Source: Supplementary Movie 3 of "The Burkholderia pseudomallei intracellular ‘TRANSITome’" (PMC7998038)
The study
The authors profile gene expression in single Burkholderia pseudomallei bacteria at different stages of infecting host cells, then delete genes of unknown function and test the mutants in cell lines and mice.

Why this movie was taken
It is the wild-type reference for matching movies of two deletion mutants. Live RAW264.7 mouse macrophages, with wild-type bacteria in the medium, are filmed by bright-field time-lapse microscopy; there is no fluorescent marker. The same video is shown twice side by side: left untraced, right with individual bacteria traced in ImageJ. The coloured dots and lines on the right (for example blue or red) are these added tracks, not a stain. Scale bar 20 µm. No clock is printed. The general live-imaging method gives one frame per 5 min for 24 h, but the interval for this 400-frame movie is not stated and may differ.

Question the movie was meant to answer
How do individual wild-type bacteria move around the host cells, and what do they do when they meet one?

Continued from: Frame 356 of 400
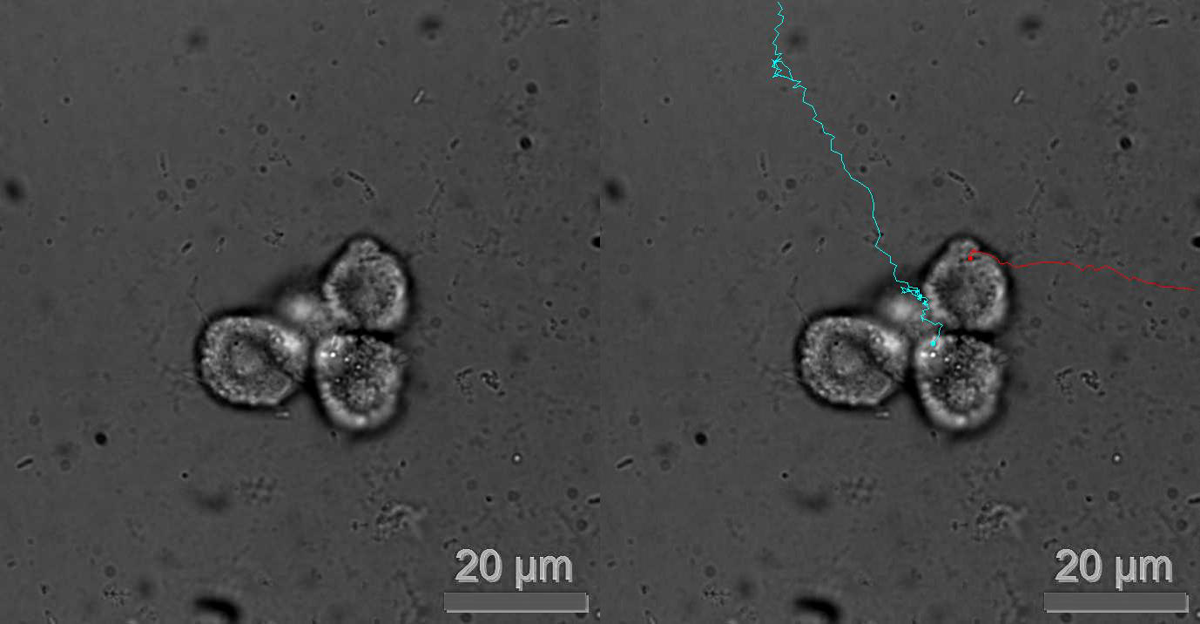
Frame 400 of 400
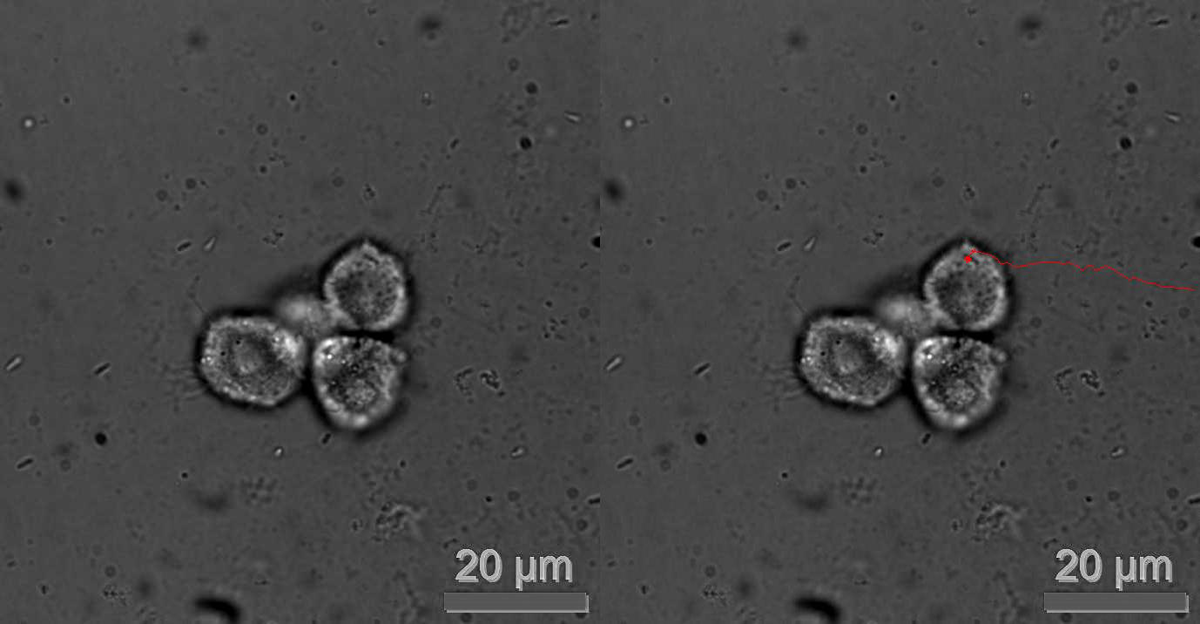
The third bacterium settles into a confined hold on the lower macrophage's shoulder and stops travelling from cell to cell. From frame 356 its marker wanders back and forth within about 3 µm, as a rod weakly adhering or trapped against closely packed cells would. The rod itself is hard to follow among the cell's bright granules after about frame 358. The trace stops after 399 without showing an exit, so its fate is unknown. The fourth bacterium stays at the upper macrophage within about half a micrometre, now over 110 frames after contact, and its dark rod still changes tilt, which makes adhesion likely. Uptake into a phagosome could look the same, but no cup was seen.

The macrophages slowly reshape. The upper cell's apical knob flattens to a blunt point. The corner of the lower cell that faces away from the leftmost cell rounds up into small lobes about 1–2 µm across, probably ruffles or blebs, and the folds on the leftmost cell smooth out. Cortical actin remodelling probably drives these changes, and none clearly encloses a bacterium.

Across the movie, wild-type bacteria approach, slide along and hold onto hosts, and two traced ones leave after long holds; entry is never demonstrated.

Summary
Flagellated *B. pseudomallei* must meet a macrophage and hold on before it can be engulfed or, as known from other work, escape its phagosome and spread. This movie shows mainly the meeting and holding stage. One bacterium is held at the leftmost macrophage's margin from frame 1 to about 127, then leaves nearly straight at about 2 µm per frame. A second enters the field around frame 114 and reaches the upper macrophage by 169. It pivots there until about 253, then passes through the clefts between cells and out below the cluster by 285. A third pauses on its way in at about frames 220–232, reaches the cluster by 279, backs off and returns, and works between cells until it is confined at the lower macrophage from 356 to 399. A fourth arrives by about 268, slides along the upper macrophage and stays to frame 400. Persistent paths on different headings suggest swimming, while many untraced rods only tumble. The macrophages slowly remodel filopodia, folds and corners, with no visible cup.

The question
The movie answers this partly. Traced wild-type bacteria travel persistently but often jaggedly, and slow or stop on meeting a host. They then jitter or pivot, slide along its surface or move through the gaps between cells. Two leave after long holds (frames 127–143 and 253–285), so contact can be reversible. The fourth is still held at frame 400, and the third's fate is unknown. Not every contact stops a bacterium: an untraced rod appears to run past the lower macrophage without pausing (frames 254–267). In the two mutant movies, no traced bacterium stays still for more than about seven frames, against more than 80 here, although tracks were selected and intervals may differ. Frames 143, 174, 264, 287 and 400 show the wild-type behaviour best. Entry is neither demonstrated nor excluded, because rods over a cell may lie on it, under it or inside. Attraction is unproven with four selected tracks, and real speeds and durations are unknown without the frame interval.

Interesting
1. Held bacteria may resume swimming abruptly. The first leaves fast and straight, and the second leaves faster than it approached; both rods can be seen sliding out of the cell's outline. Motor restart or failure of an adhesin could explain this. I am fairly sure of the release but unsure of its cause. *Pseudomonas aeruginosa* also swims more slowly and pauses near host cells, largely through type IV pili (PMC5155295). Fluorescent bacteria with labelled flagella, plus flagellar, pilus and adhesin mutants, would test it.

2. Clefts between macrophages may guide bacteria from host to host. The second (frames 253–285) and third (about 332–356) both follow cell boundaries, the third lying lengthwise along the margin. Confidence is moderate for the paths but low for wall guidance, as height is unresolved. Confocal tracking around live cells, compared with cell-sized inert posts, would separate steering by walls from host cues.

3. Contact lasting over 100 frames draws no visible cup. Binding may not readily trigger engulfment, uptake may be too subtle to see, or the film may simply be too short. Other macrophages took about half a minute to two minutes to engulf *E. coli*, and some contacts broke without uptake (PMC3791455). Confidence is low. Actin and membrane reporters with inside/outside bacterial staining, at a known frame interval, would distinguish these.

